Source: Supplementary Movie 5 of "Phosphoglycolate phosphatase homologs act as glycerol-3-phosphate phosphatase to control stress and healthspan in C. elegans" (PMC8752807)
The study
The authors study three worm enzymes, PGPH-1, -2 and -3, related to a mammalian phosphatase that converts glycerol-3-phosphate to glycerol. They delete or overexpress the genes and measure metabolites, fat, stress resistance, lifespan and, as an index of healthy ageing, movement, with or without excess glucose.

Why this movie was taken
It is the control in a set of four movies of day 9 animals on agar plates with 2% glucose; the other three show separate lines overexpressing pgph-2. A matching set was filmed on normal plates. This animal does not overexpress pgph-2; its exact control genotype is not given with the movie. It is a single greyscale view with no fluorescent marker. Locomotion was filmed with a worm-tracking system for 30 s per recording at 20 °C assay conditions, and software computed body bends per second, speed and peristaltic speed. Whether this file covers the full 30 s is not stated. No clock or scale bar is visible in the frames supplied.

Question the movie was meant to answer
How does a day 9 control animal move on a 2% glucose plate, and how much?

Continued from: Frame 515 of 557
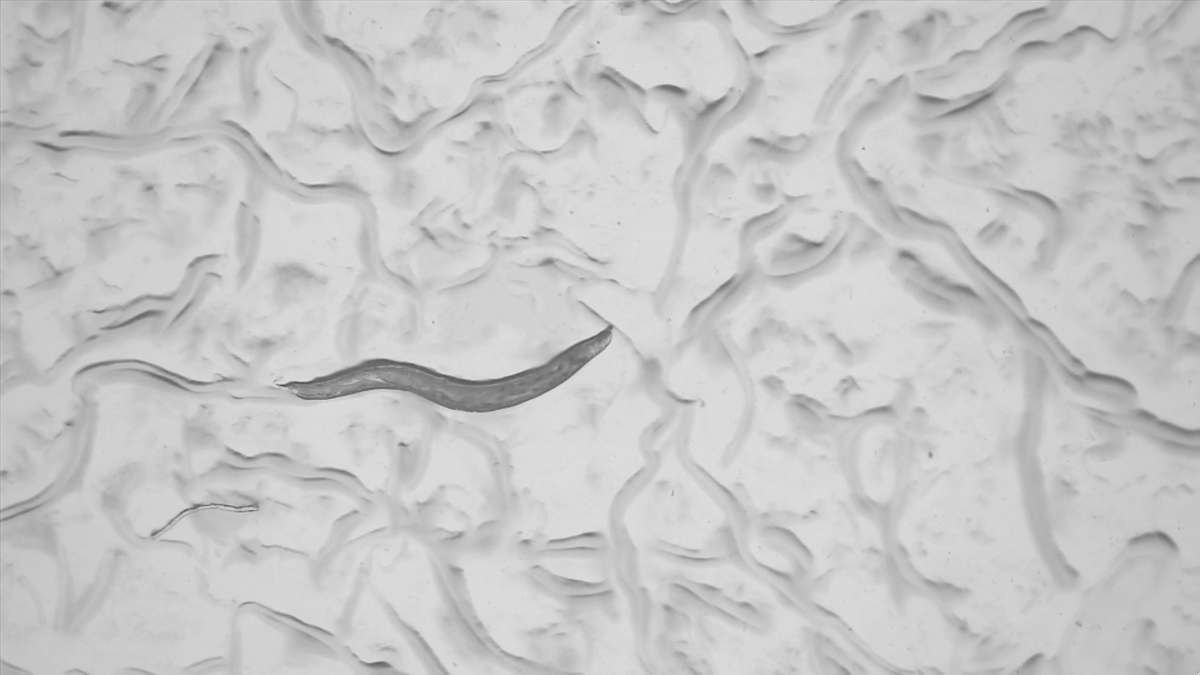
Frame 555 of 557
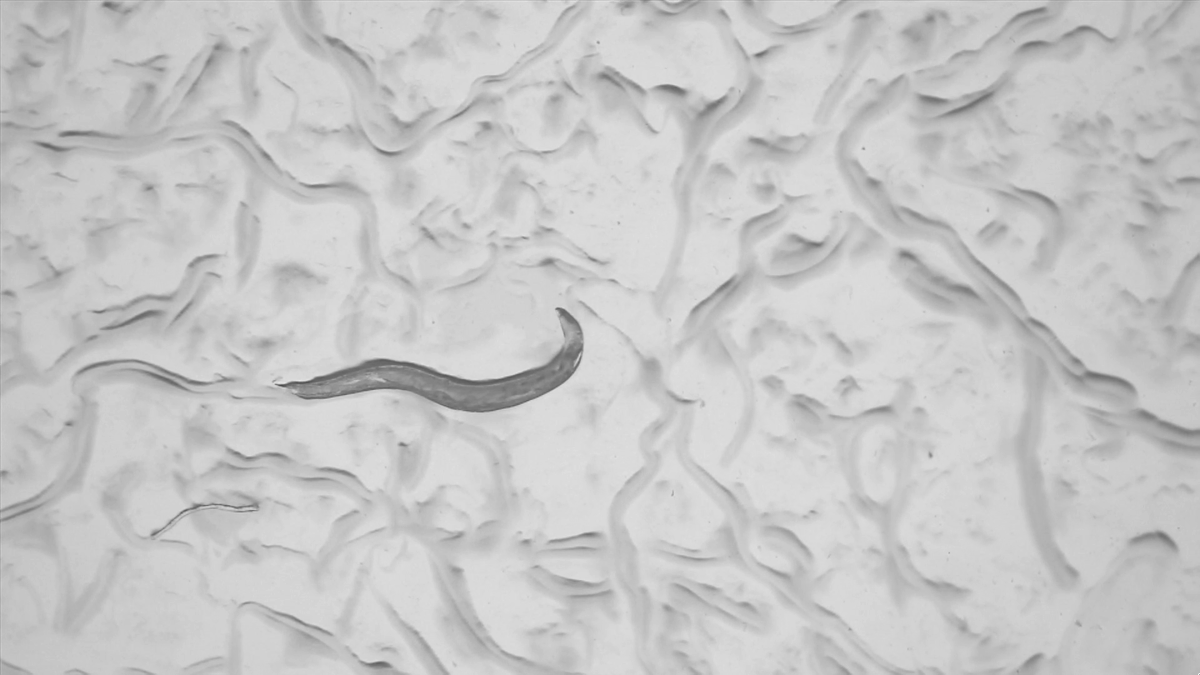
The worm is curling its head deeply toward the side on which it began curled, so muscle there is clearly contracting, with probable relaxation of the opposing strip. The tip flexes first and quickly hooks back over the body, then the neck rounds behind it. Later the neck curve steepens more slowly while the tip opens slightly and points more outward. This is a short tip-to-neck sequence, opposite to the order in which the last hook opened, and the tip appears to be controlled partly separately from the neck.

The midbody trough, rear crest and tail stay in place, so the bend does not run on as a forward-crawling wave, and the reach lost comes from curling. Both sides of the head can hook strongly.

Over this recording, this old animal keeps strong bending at the head and shows weak trunk drive, with two small backward slides as its only clear travel. A single control cannot separate age, glucose and an ordinary pause.

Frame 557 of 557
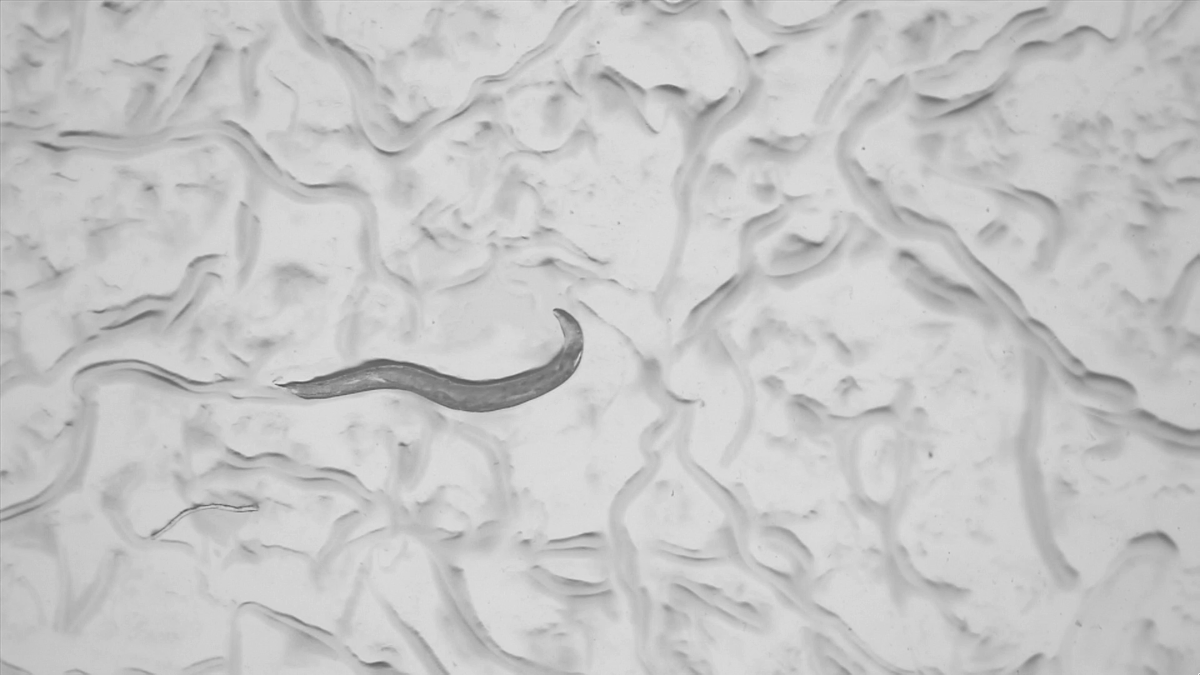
The worm does not visibly change posture over these last two frames. Its head stays deeply curled toward the side of its opening curl, and the trunk curves and tapered far end keep their places, so no wave leaves the head bend and the animal gains no ground. The interval is too short to tell whether the neck muscle is holding the curl or still shortening slowly.

The recording therefore ends with a head swing under way or held, not with crawling. For the question the movie was meant to answer, this day 9 control on 2% glucose repeatedly bends its head to both sides, reshapes its trunk weakly and slips backward by less than a tenth of its length. A measure of bending could thus register activity that a measure of speed would miss. "Weak trunk drive" remains my inference, because weak muscle, poor grip or an ordinary pause could also keep the animal in place.

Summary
This old worm moves by alternating shortening and relaxation of opposite body-wall muscle strips. Known worm circuits control the head more finely than the trunk, and crawling needs bends that travel along the whole body. Here the head does most of the bending. A clear pharynx region, ending at a sharp border with the dark intestine, and a whip-like tail at the other end support that assignment. The head starts deeply curled (frame 1), straightens (frame 75), hooks to the opposite side (frames 99–170), opens at the tip (frame 197) and re-hooks (frame 223). It swings out and back (frames 231–287), stays hooked until about frame 465, then opens through straight (frames 481–515) and curls to its original side (frames 525–557).

The trunk slides backward in two short bouts, about 5% of body length in frames 1–63, nearly all by frame 31, and about 4% in frames 427–497. In both, the front bend runs out toward the head tip, and the neck straightens before the tip. Between them the trunk stays within about 1% of its place while its midbody bend flattens (about frames 200–300) and then deepens. Reverse drive with slip probably explains both bouts. No clock is visible, so I cannot give seconds.

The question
The movie answers this partly. This day 9 control on 2% glucose moves mainly by large, repeated head swings to both sides (frames 1, 75, 163, 197, 555), with slow trunk reshaping (frames 200–500). It barely travels: the net shift is about 7% of body length, backward. How the animal moves is therefore clear. How much is clear only in relative terms, because scale and duration are missing, so body bends per second and speed cannot be calculated. The normal-plate control filmed in the same study creeps forward roughly a quarter of its length before partly backing up, so low travel is not unique to glucose. One animal per condition cannot separate age, glucose and an ordinary pause, or show any effect of pgph-2. A later study reports that pgph-2 overexpression improves locomotion on excess glucose (PMC10457390).

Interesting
First, the head bends strongly without recruiting the trunk (frames 75–427). The trunk hardly slides in all that time. Coupling between head and trunk circuits may be weak, or the animal may simply be dwelling. The uncoupling itself is clear; its cause is not. In other worms, removing the backward motor neurons of the midbody uncouples head from tail bending (PMC5780044). Gentle touch, or optogenetic activation of forward command interneurons, would show whether the trunk can still propel.

Second, the only travel is backward. In frames 427–497 the bends move headward by roughly a tenth of body length along the body, while the body backs up only about 4%. I am confident of the direction and of the slip. Less certain is whether weak muscle, low amplitude or poor grip causes it. Calcium imaging of the backward motor neurons and filming on agar of different stiffness would separate drive from grip.

Third, the tip flexes separately from the neck. It opens and closes while the neck stays bent (frames 170–255), and later leads the neck into the final curl (frames 515–557). One side holds the hook for most of the recording. Fine head control may outlast propulsion, with a dorsal–ventral bias. I am confident of the flexing, but unsure of any bias. Higher magnification, identifying the vulval side, and comparing ages with and without glucose would test this.

